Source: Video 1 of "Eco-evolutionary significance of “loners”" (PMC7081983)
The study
The authors plate natural isolates of the social amoeba Dictyostelium discoideum, all collected at one site, on non-nutrient agar without food. They compare how the starving cells of different strains behave during development, and whether the agar concentration (substrate porosity) matters.

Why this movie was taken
It is one of a set of time lapses covering two strains on two agar concentrations; this one is strain NC85.2 alone on 2% agar. Cells were grown on bacteria, washed free of them and plated evenly. There is no fluorescent marker: these are transmitted-light pictures from an inverted microscope with a 4x objective and a colour camera, one every 5 min, in a single panel. The clock (hours:minutes) starts at 00:05 and reads 00:00 in the last of 288 frames, which at 5 min per frame fits a 24 h clock rolling over. How long after plating filming began is not stated. The bar along the top edge marks progress through the movie. Scale bar 0.3 mm.

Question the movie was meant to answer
How does the distribution of the cells across the field change over time after food is removed?

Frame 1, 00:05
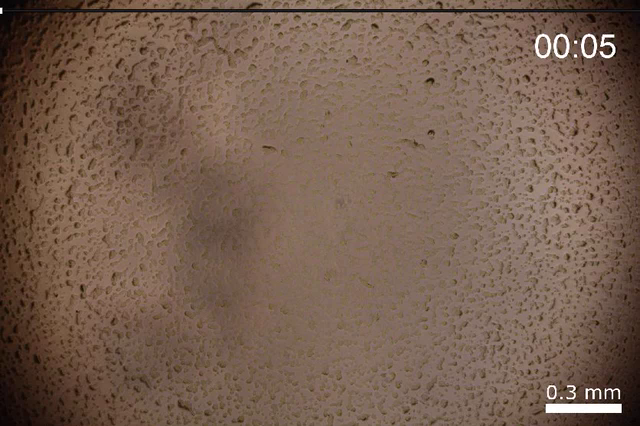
The NC85.2 amoebae have lost their bacterial food and lie scattered over the agar, apparently largely as small clumps, with no streams, mounds or stalks. Bodies of mixed size cover the whole field; about a quarter exceed 20 µm across and the longest reach about 40 µm. A *Dictyostelium* amoeba is roughly 10-15 µm, so the larger ones are probably pairs or small groups rather than single cells. Uneven lighting and relief contrast make the central cells faint, so their apparent sparseness there need not be real.

In well-studied strains, starvation halts growth and, over several hours, switches on developmental genes, including those for the cAMP receptor cAR1, the adenylyl cyclase ACA and adhesion proteins. Some cells then release cAMP pulses; neighbours relay them and crawl toward the source, while secreted phosphodiesterase clears the signal between pulses. Cells join head to tail into streams, gather into mounds, and build fruiting bodies in which dead stalk cells lift dormant spores. Some cells stay behind as solitary loners.

The movie tests when and where this strain's cells aggregate, and how many remain outside. Agar concentration could matter by altering how signals diffuse or how cells move. A single frame cannot show whether signalling has already begun.

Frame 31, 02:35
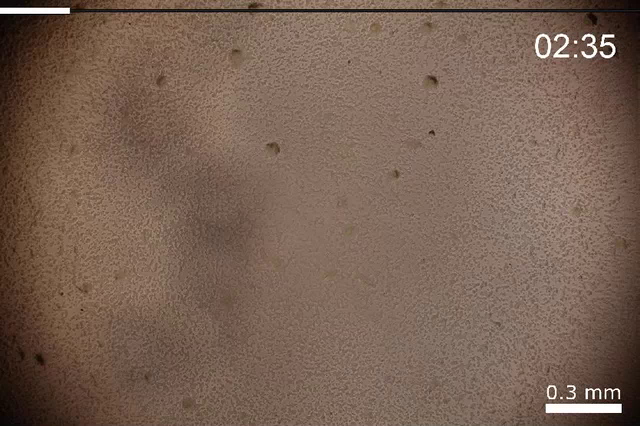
The NC85.2 amoebae are dispersing, not aggregating: by 02:35 clumps have given way to a nearly even layer of fine grains of about 10 µm, near the size of single cells. At first the clumps become fewer, rounder and somewhat larger, so some neighbours probably merge. The fastest change follows, between about 00:55 and 01:45, when small cells fill the spaces as clumps shrink or vanish. Only a few compact bodies remain, either persistent clumps or debris.

The clumps probably formed by weak vegetative adhesion during washing and plating, and cells then gripped the agar and crawled out. Secreted repellents could help: in laboratory strains AprA disperses dense groups of cells (PMC4010531). Soaking away of residual liquid could also release the clumps. No streams or new centres appear, so coordinated cAMP-guided aggregation is not yet visible, although early starvation genes may already be active.

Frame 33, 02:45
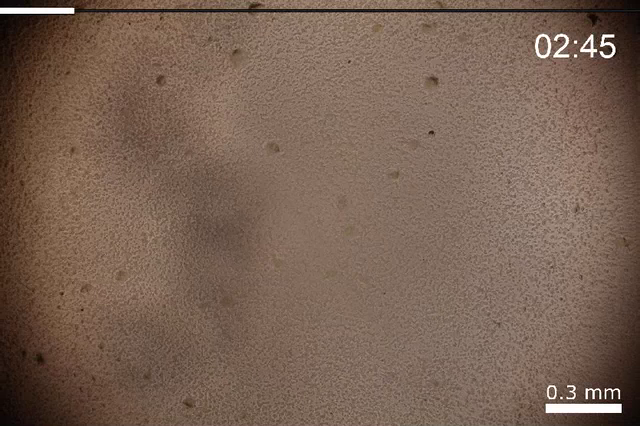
The NC85.2 amoebae stay spread as a nearly even, single-cell-scale layer, and no streams, centres or widening gaps appear in these 10 minutes. The cells are probably still crawling: the fine grain pattern is rearranged from one frame to the next, while several compact bodies hold their positions. At speeds typical of laboratory strains, roughly 5-10 µm/min, a cell can move past several neighbours in 5 minutes, so individual paths cannot be followed here. Movement without net gathering fits undirected crawling, although weak or local cAMP signalling could go unseen.

Two of the remaining bodies change. One near the middle of the layer loses relief by 02:45, and a pale, rounded one near the edge of the lit area becomes smaller and irregular by 02:40. These may be late clumps flattening or shedding cells, which would make them living remnants rather than debris, but a slight focus change could also soften their outlines.

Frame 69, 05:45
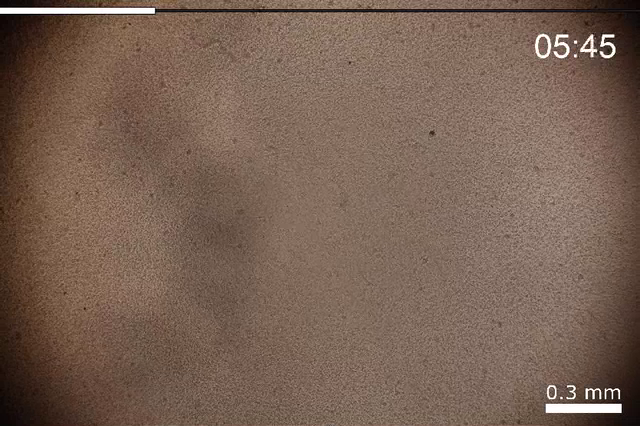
The NC85.2 amoebae finish spreading and remain unaggregated: by 05:45 they form the most uniform layer so far, without streams, centres or cleared territories. Most of the larger leftover bodies fade in place between 02:45 and about 04:15, some through a pale patch. This supports living clumps that flatten and release cells, although liquid pockets soaking into the agar could fade similarly. One sharp, dark speck never moves or shrinks and is probably debris.

The cell pattern becomes finer but does not fade: its contrast stays about level at the edges and rises in the middle of the field. Cells probably separate further and fill the gaps between them, and they may also shrink as they digest their remaining food, though a small focus shift could contribute. Scattered dark dots, cell-sized or slightly larger, come and go without growing into centres; they may be rounded cells or brief contacts.

Laboratory strains often begin aggregating 4-6 hours after starvation. These cells may be building up cAMP receptors and adhesion proteins during this outwardly quiet period, but neither that nor early signalling is visible.

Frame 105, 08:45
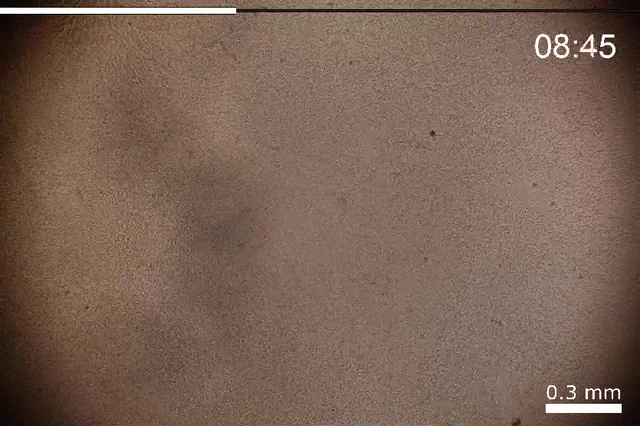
The NC85.2 amoebae remain a continuous layer without mounds or cleared territories, but the first sign of gathering appears at its very end: by 08:45 cells near the upper-left margin line up in faint radial rows that were absent at 08:35. This is probably the outer fringe of an aggregation centre beyond the field. Before that, scattered dark dots become fewer, falling by roughly a third between 05:45 and 07:35, as rounded cells or small contacts probably settle into the layer. The grain is finer at 07:35; its fading afterwards is a video-compression effect and says nothing about the cells.

Filming has now passed the 4-6 hours at which laboratory strains often begin aggregating, so NC85.2 is slow by that standard under these conditions. Its cells may have been building cAMP receptors and relay machinery, or pulsing too weakly to draw neighbours together. cAMP waves typically recur every few minutes, close to the 5-minute frame interval, so this movie can neither show nor exclude them.

Fixed faint lines near the debris speck look like surface marks. A dark body newly visible at the lower edge by 08:45 could be debris or an early clump, but no cells visibly converge on it.

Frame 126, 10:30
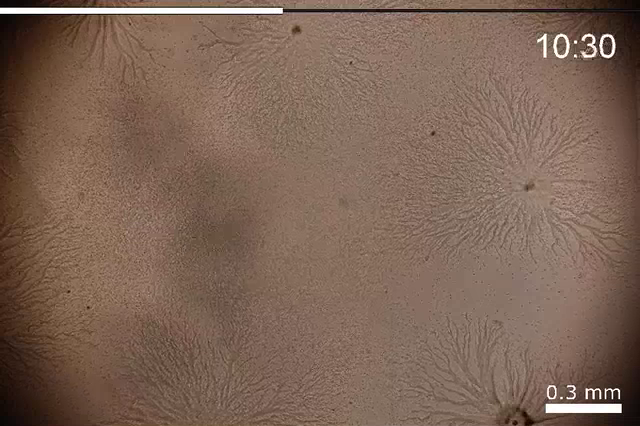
The NC85.2 amoebae now aggregate, and the continuous layer breaks into separate territories, each with branching streams converging on a centre. The first rows of aligned cells, at the upper-left margin, lengthen by 08:55 and point to a centre beyond the field. Faint streams reach the dark body at the lower edge by 09:05, so that body was an early aggregate rather than debris. Another small dot, already present at 08:45, thickens by 09:35; radial rows form on its outer side by about 09:45 and streams surround it by 10:05. Compression had blurred this area just before 10:05, so the apparent suddenness there should not be trusted.

The long quiet phase therefore ended in coordinated, long-range attraction: the streams reach about 0.5 mm, many cell lengths. This fits relayed cAMP, with cells adhering head to tail and their own cAMP release reinforcing the streams, although no waves are resolved. Nearby cells were probably gathered first, leaving the pale, sparse ring around the right-hand centre.

Territories mature at different times. Ground between them is thinning, with scattered dots remaining: possible loners, or cells not yet recruited.

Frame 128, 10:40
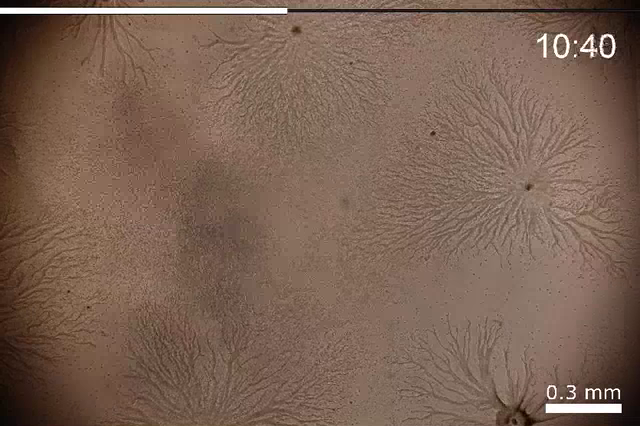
The NC85.2 amoebae are drawing into tighter streams as recruitment spreads outward, so the territories show sharper borders. In the right-hand territory, granular ground on the side facing the middle of the field resolves into branches, and the stream-forming edge now lies roughly 0.1 mm farther out than at 10:30. The fan below the upper body sharpens in the same way. Much of both steps falls on one frame, 10:35, when the compressed picture is refreshed, so the advance was probably more gradual. Cells probably crawl inward while the zone of organized cells grows outward: each responding cell relays cAMP to the next, and neighbours adhere and follow.

The streams near the right-hand centre also begin to fill its pale surround, but the centre itself hardly enlarges. Most recruited cells therefore seem to be still in transit.

Between the right-hand and lower-right territories, the ground is now nearly bare apart from scattered dots at similar density, and stream tips there barely shift. Recruitable cells on that border may be largely used up. The remaining dots look more like loners, although late recruitment remains possible. The middle-left layer is still granular and mostly unstreamed.

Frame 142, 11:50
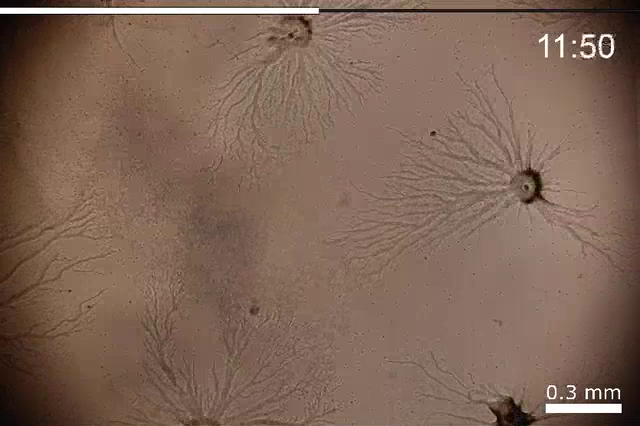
The NC85.2 territories pass from recruitment to collection, as streams empty their cells into growing mounds. At the right-hand centre, cells pile up around the original small body from about 11:05, building a mound roughly 0.13 mm wide by 11:50. This confirms that most cells were still in transit at 10:40. Streams merge into fewer trunks, probably through adhesion and cAMP released by the cells ahead. Those on the far right and lower sides empty first, while those facing the middle extend slightly farther outward, still drawing on unrecruited cells.

Other territories keep their own timing: several lumps beside the upper centre consolidate into a mound by 11:50, and the lower-right aggregate has drained most of its visible streams. A new dark body appears by 11:15 near the lower territory's outer streams and enlarges; it may be a late secondary centre, but no streams clearly converge on it.

Scattered dots persist on ground the streams have left, strengthening the case for loners, although stragglers remain possible.

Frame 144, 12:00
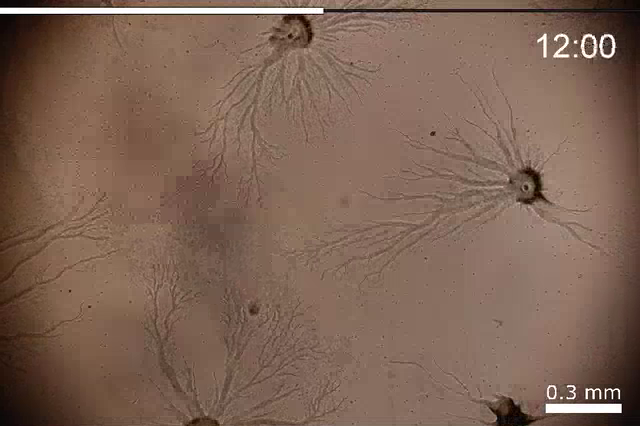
The NC85.2 territories are now competing for the last unaggregated cells, recruiting at their outer edges while their inner streams keep emptying. The right-hand territory shows both at once. Its upper branches thin, shorten and merge, while its lower branches facing the middle now end farther out. Most of that apparent jump appears at 11:55, when the compressed picture of this ground is refreshed after changing little for many minutes. Over the 90 minutes since 10:30 the edge of this sector has moved out by only about 0.2 mm, or 2-3 µm/min. That is no faster than amoeba crawling, but it runs opposite to the expected inward flow, so cells already in place are probably being organized by relayed cAMP. The upper, lower and left territories also show branches reaching into the granular layer between them, which compression blurs so that its depletion cannot be judged.

The upper lumps draw closer into one mound, and the lower-right aggregate is reduced to about one thin visible stream.

The small dark body near the lower territory barely grows, and streams pass it toward the lower centre. This weakens the secondary-centre reading: if it is a clump of cells, it is not visibly attracting its neighbours.

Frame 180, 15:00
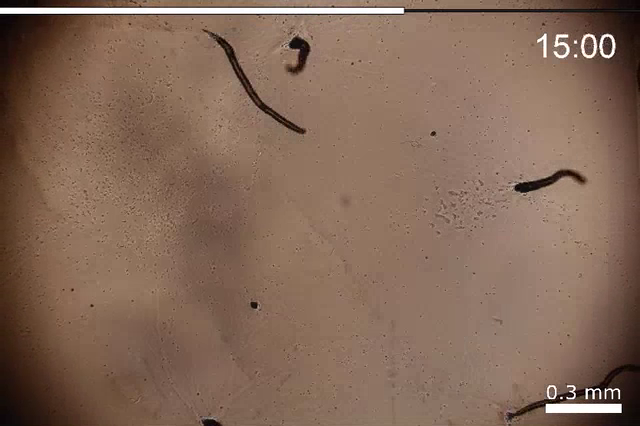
The NC85.2 aggregates become multicellular bodies: streams drain, mounds compact, and tips rise into fingers and slugs. Most streams collapse by 13:30. The right-hand mound darkens, probably as cells pack and pile up, then elongates from about 14:00 to roughly 0.3 mm by 15:00. Probably, prestalk cells sort to a tip that guides the rest through cAMP. A slug about 0.6 mm long enters from beyond the upper edge; both its ends advance at about 0.4-0.5 mm/h from 14:30, so it migrates rather than merely lengthens.

Collection is incomplete. Parts of the right-hand streams break into single cells and small clumps by 13:00-13:30, and these remain behind. Weakened adhesion or a lost cAMP signal could explain this. Many dots also persist in the middle-left ground, so leftover cells are unevenly distributed and some loners are failed recruits.

The small body near the lower territory draws in short streams at 13:00, then compacts, so it was a secondary centre after all.

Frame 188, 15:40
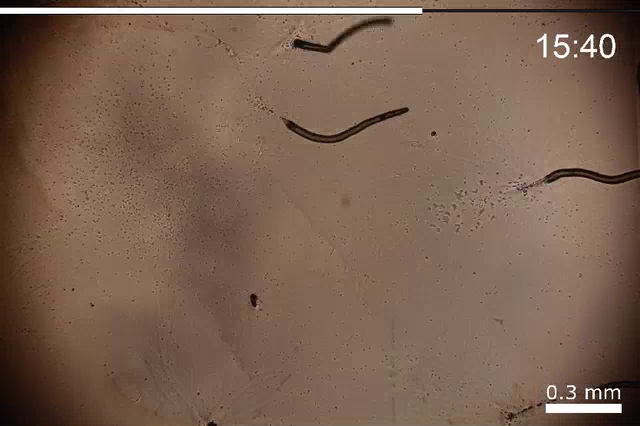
The NC85.2 fingers are turning into migrating slugs, so collected cells now leave the sites where they aggregated. The right-hand finger advances its tip while its base stays anchored until about 15:25; the base then releases, leaving streaks and cells behind. The upper finger swings its raised tip sideways and stretches to about 0.4 mm, but its base is still attached. The lower-right slug has mostly left the field, and even the small secondary centre elongates slightly, so few cells suffice to form a polarized body.

The free slug speeds up to roughly 0.6-0.7 mm/h. Its tip lifts out of focus around 15:15-15:20, bends and settles on a new heading, and the body follows. This fits a prestalk tip steering the cells behind it. How it does so is unsettled: one study measured cAMP waves running back from slug tips (PMC6478855), while another found that cAMP oscillations fade as slugs start to migrate (PMC6345914). Its rear thins to a thread and sheds material by 15:35, probably slime sheath and lost cells.

The broken stream cells do not follow the departing slug, and they round into small clumps: they remain excluded.

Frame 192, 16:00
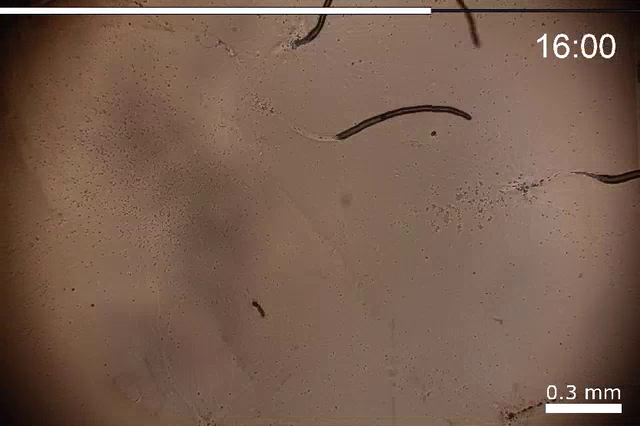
The NC85.2 slugs now disperse the collected cells, while the unaggregated cells stay where aggregation left them. The free slug advances about 0.25 mm in 20 minutes, roughly 0.7 mm/h, at nearly constant length. Its tip turns and its rear follows much the same curve, leaving a faint trail, probably collapsed slime sheath. This supports tip-led steering, with the cells behind pulling against the sheath and agar.

The right-hand slug has pulled clear of its origin, trailing a thin thread. The secondary centre has become a slender body about 0.08 mm long and shifts only about 0.04 mm. This fits the slower migration known for small slugs, though it has only just begun to move.

The upper finger lifts and swings beyond the edge with its base still anchored. The blurred, raised tip entering farther right from 15:50 is probably another slug, since a loop would require the finger to double in length. Headings differ, so no shared directional cue is evident.

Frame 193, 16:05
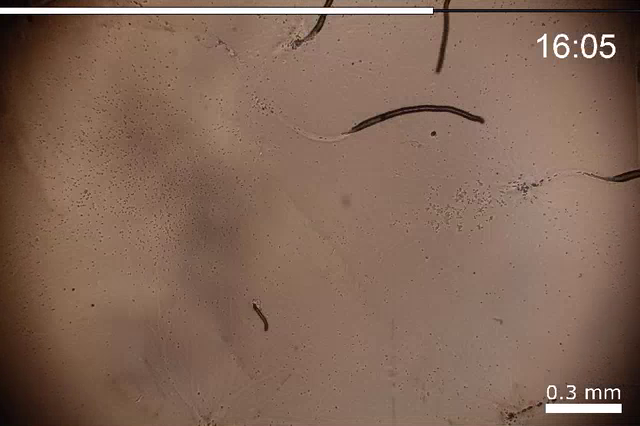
The NC85.2 slugs keep carrying collected cells away, and the small secondary body is starting the same shift from anchored finger to slug. Its front advances about 0.05 mm in 5 minutes while its rear stays put, stretching it to roughly 0.12 mm. That front matches the free slug's pace of about 0.6-0.7 mm/h, so the earlier idea that this body is slow because it is small is weakened, although stretching is not yet sustained migration.

The free slug's tip and rear advance together; its rear tapers into the trail, probably pulling out of sticky sheath. The right-hand slug also moves on, lengthening the pale trail behind it.

The tip entering at the upper edge shifts nearly 0.2 mm and reverses its sideways lean. That is too fast for ordinary slug crawling, so it is probably a raised tip swinging through the air, perhaps before settling. The scattered cells and broken-stream clumps do not visibly follow any slug.

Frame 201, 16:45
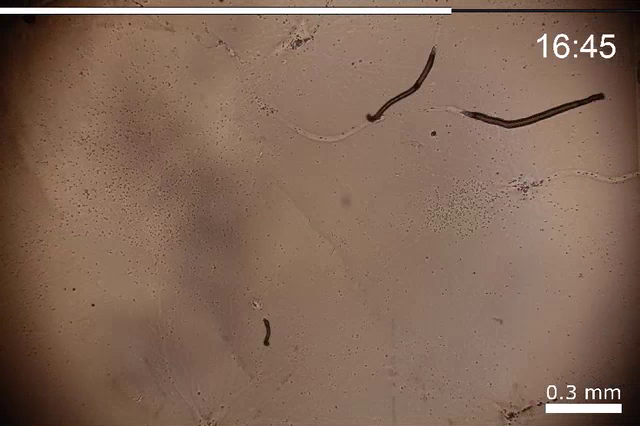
The NC85.2 cells left behind by the right-hand stream are now separating: between about 16:10 and 16:30 their small clumps break up and fill the patch with many single-cell grains. The clumps therefore did not stay as units. This is too fast for division and mirrors the early dispersal after plating. Adhesion probably weakens once the slug and its cAMP signal have gone, but the cells may still be able to reaggregate.

The free slug turns near 16:20 and its bend then stays fixed on the agar while the body passes through it at roughly 0.7 mm/h, strong support for tip-led steering. The entering tip settles, slows to about 0.4 mm/h and proves to be a complete slug; its tip bunches up on reaching the free slug's trail. The right-hand slug and upper finger leave the field, shedding cells.

The small body stretches, stalls, then pulls in its rear, netting only about 0.06 mm, so the slow-small-slug idea regains support.

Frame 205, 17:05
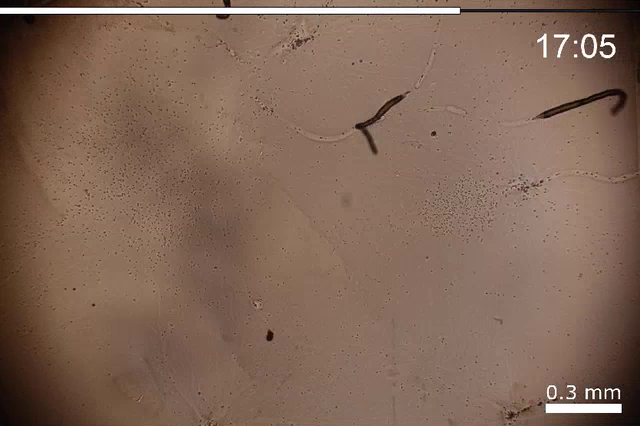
The NC85.2 slugs are re-steering while their rears keep advancing, and the smallest body seems to be ending migration. The slug stalled at the free slug's trail broadens at its front, then from 17:00 sends a new tip off at a sharp angle, about 0.12 mm long by 17:05. Its rear advances steadily at about 0.6 mm/h, so cells probably pile up behind the halted tip until it finds a new heading. The free slug's tip lifts out of focus and hooks back while its rear moves at about 0.85 mm/h, so the body shortens on the agar. Both slugs leave clear, tube-like trails containing a few cells, strengthening the sheath reading.

The small body draws in its rear and becomes a compact dark spot by 17:05. It is probably standing upright, perhaps to begin culmination, though simple contraction is possible; its slow net movement may therefore reflect stopping.

The cells left behind by the right-hand stream space out more evenly, without regrouping.

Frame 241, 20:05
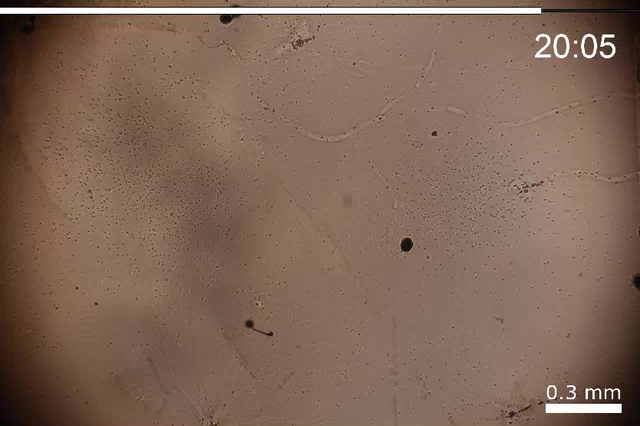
The NC85.2 slugs are switching from migration to culmination, so cells carried away from their aggregates are now being raised off the agar. The slug with the new tip first passes through its turning point at about 0.6 mm/h, strengthening tip-led steering. By 18:05 its front folds back while its rear catches up; it is short and curled by 18:35 and a compact, round body by 19:05. Its outline then narrows, probably as the body rises toward the viewer, though compaction alone would look similar.

The smallest body shows the outcome from the side: a thin stalk separates its head from its base by 19:05 and reaches about 0.1 mm by 20:05. This confirms the earlier culmination guess. In laboratory strains, prestalk cells vacuolate and die within a cellulose tube while prespore cells climb it.

The cells left by the right-hand stream spread from roughly 0.3 to 0.45 mm across. That fits undirected crawling, with no reaggregation; the middle-left cells likewise remain behind.

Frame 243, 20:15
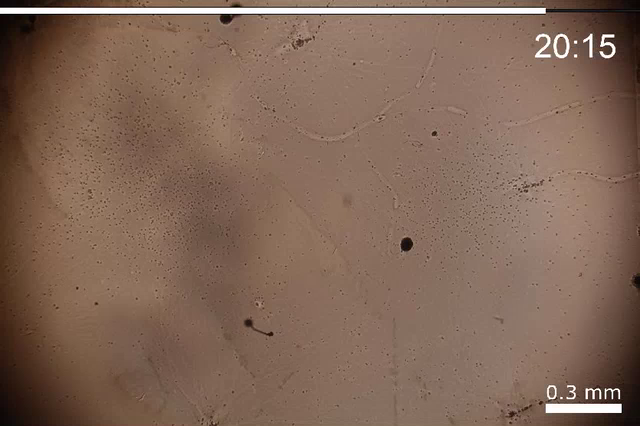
The NC85.2 structures are culminating slowly while the leftover cells keep crawling individually, so the overall distribution barely changes in these 10 minutes. The small fruiting body keeps its base fixed; its head shifts by less than about 0.01 mm and its stalk looks slightly more bowed. That could be slight stalk extension or a gentle swing, and is too small to tell whether prespore cells are still climbing. The larger compact body keeps its place and outline, which fits either a body rising toward the viewer or a pause.

In the patch left by the right-hand stream, individual cells change positions relative to one another, yet no streams or clumps form and the patch does not measurably widen. This again fits undirected crawling without effective cAMP-guided recruitment. A few cells remain inside or along the slug trails, and the dark cluster at the right-hand slug's origin persists, perhaps held by abandoned sheath or adhesion.

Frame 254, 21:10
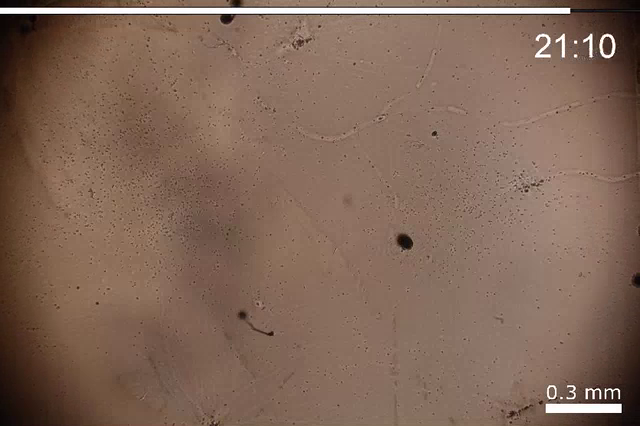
The NC85.2 culminants are still raising their collected cells, while the last clump at the right-hand slug's origin stays where it is. The small fruiting body lengthens from about 0.1 to 0.13 mm with its base fixed, most visibly after 20:35, and its head softens as it probably rises out of focus. The earlier ambiguous shift therefore looks like slow stalk extension, at roughly 0.04-0.05 mm/h, probably with prestalk cells still joining the top of the stalk and carrying the prespore mass upward.

The larger compact body holds its outline until about 20:45, then becomes oval, tilted and blurred at one end by 21:10. This favours a rising body leaning off vertical over a lasting pause, although its stalk is not visible.

The dark clump keeps about the same area and number of grains; pale speckling around it follows brief lighting dips and is not evidence that cells are leaving. Unlike the neighbouring stream remnants, these cells therefore stay together for now, perhaps held by abandoned sheath, by adhesion, or because some are dead. No leftover cells regroup, either there or in the middle-left patch.

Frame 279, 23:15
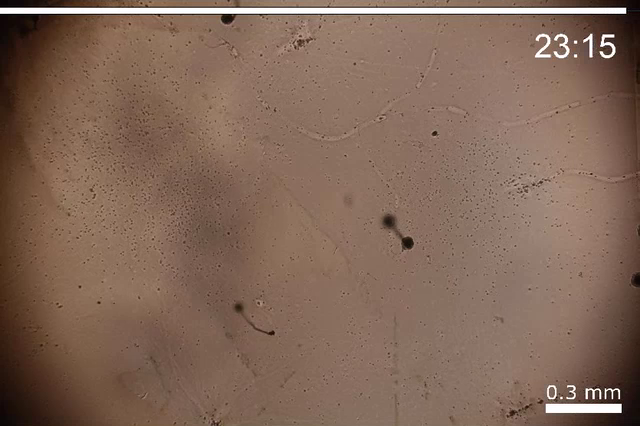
The larger NC85.2 culminant is now raising part of its collected cells on a visible stalk, confirming that the compact body was rising and leaning, not pausing. Its oval outline splits by 21:50: a blurred head moves away from a sharp base that stays put, and a thin stalk links them from about 22:15. Their projected separation reaches about 0.11 mm, growing at a fairly steady 0.04-0.05 mm/h, a minimum because the head also rises out of focus. Prestalk cells are probably extending the stalk while prespore cells climb with it. The base looks about as large as the head, each roughly 0.05 mm across, so a substantial share of the cells may still be on the agar; it could be a basal disc plus cells left behind.

The small fruiting body's head shifts only about 0.03 mm, mostly before 22:15, so its stalk is probably nearly finished.

The clump at the right-hand slug's origin persists along the trail and loses at most a little of its dark area. The nearby single cells space out more evenly without streams, consistent with undirected crawling; starved but unaggregated, they remain outside the fruiting bodies.

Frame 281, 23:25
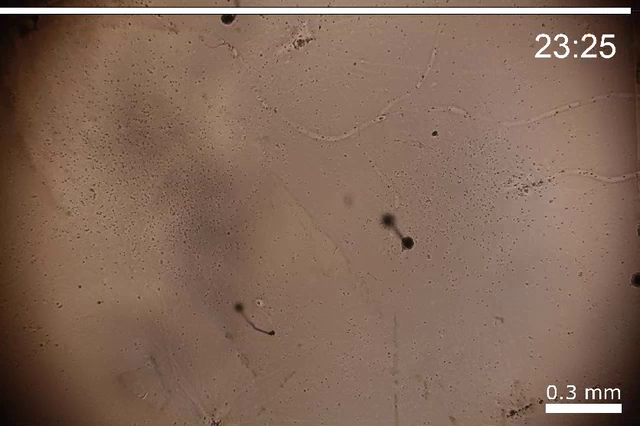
The NC85.2 population keeps its split between raised and leftover cells, with little change in these 10 minutes. The larger culminant's head moves only about 0.005 mm farther from its fixed base. That is near the measurement limit but compatible with the earlier slow stalk extension. The small fruiting body does not measurably move, supporting a nearly finished stalk.

The leftover cells remain active: in the patch beside the right-hand slug's origin, single cells change neighbours between frames without forming pairs that last, streams or clumps. The clump at that origin frays only slightly. By contrast, several cells inside the upper slug trail hold almost the same positions. They may be confined by the collapsed sheath, stuck or dead; 10 minutes is too short to tell. Undirected crawling without regrouping still fits the free cells best, probably because any cAMP signalling there is too weak or uncoordinated to recruit them.

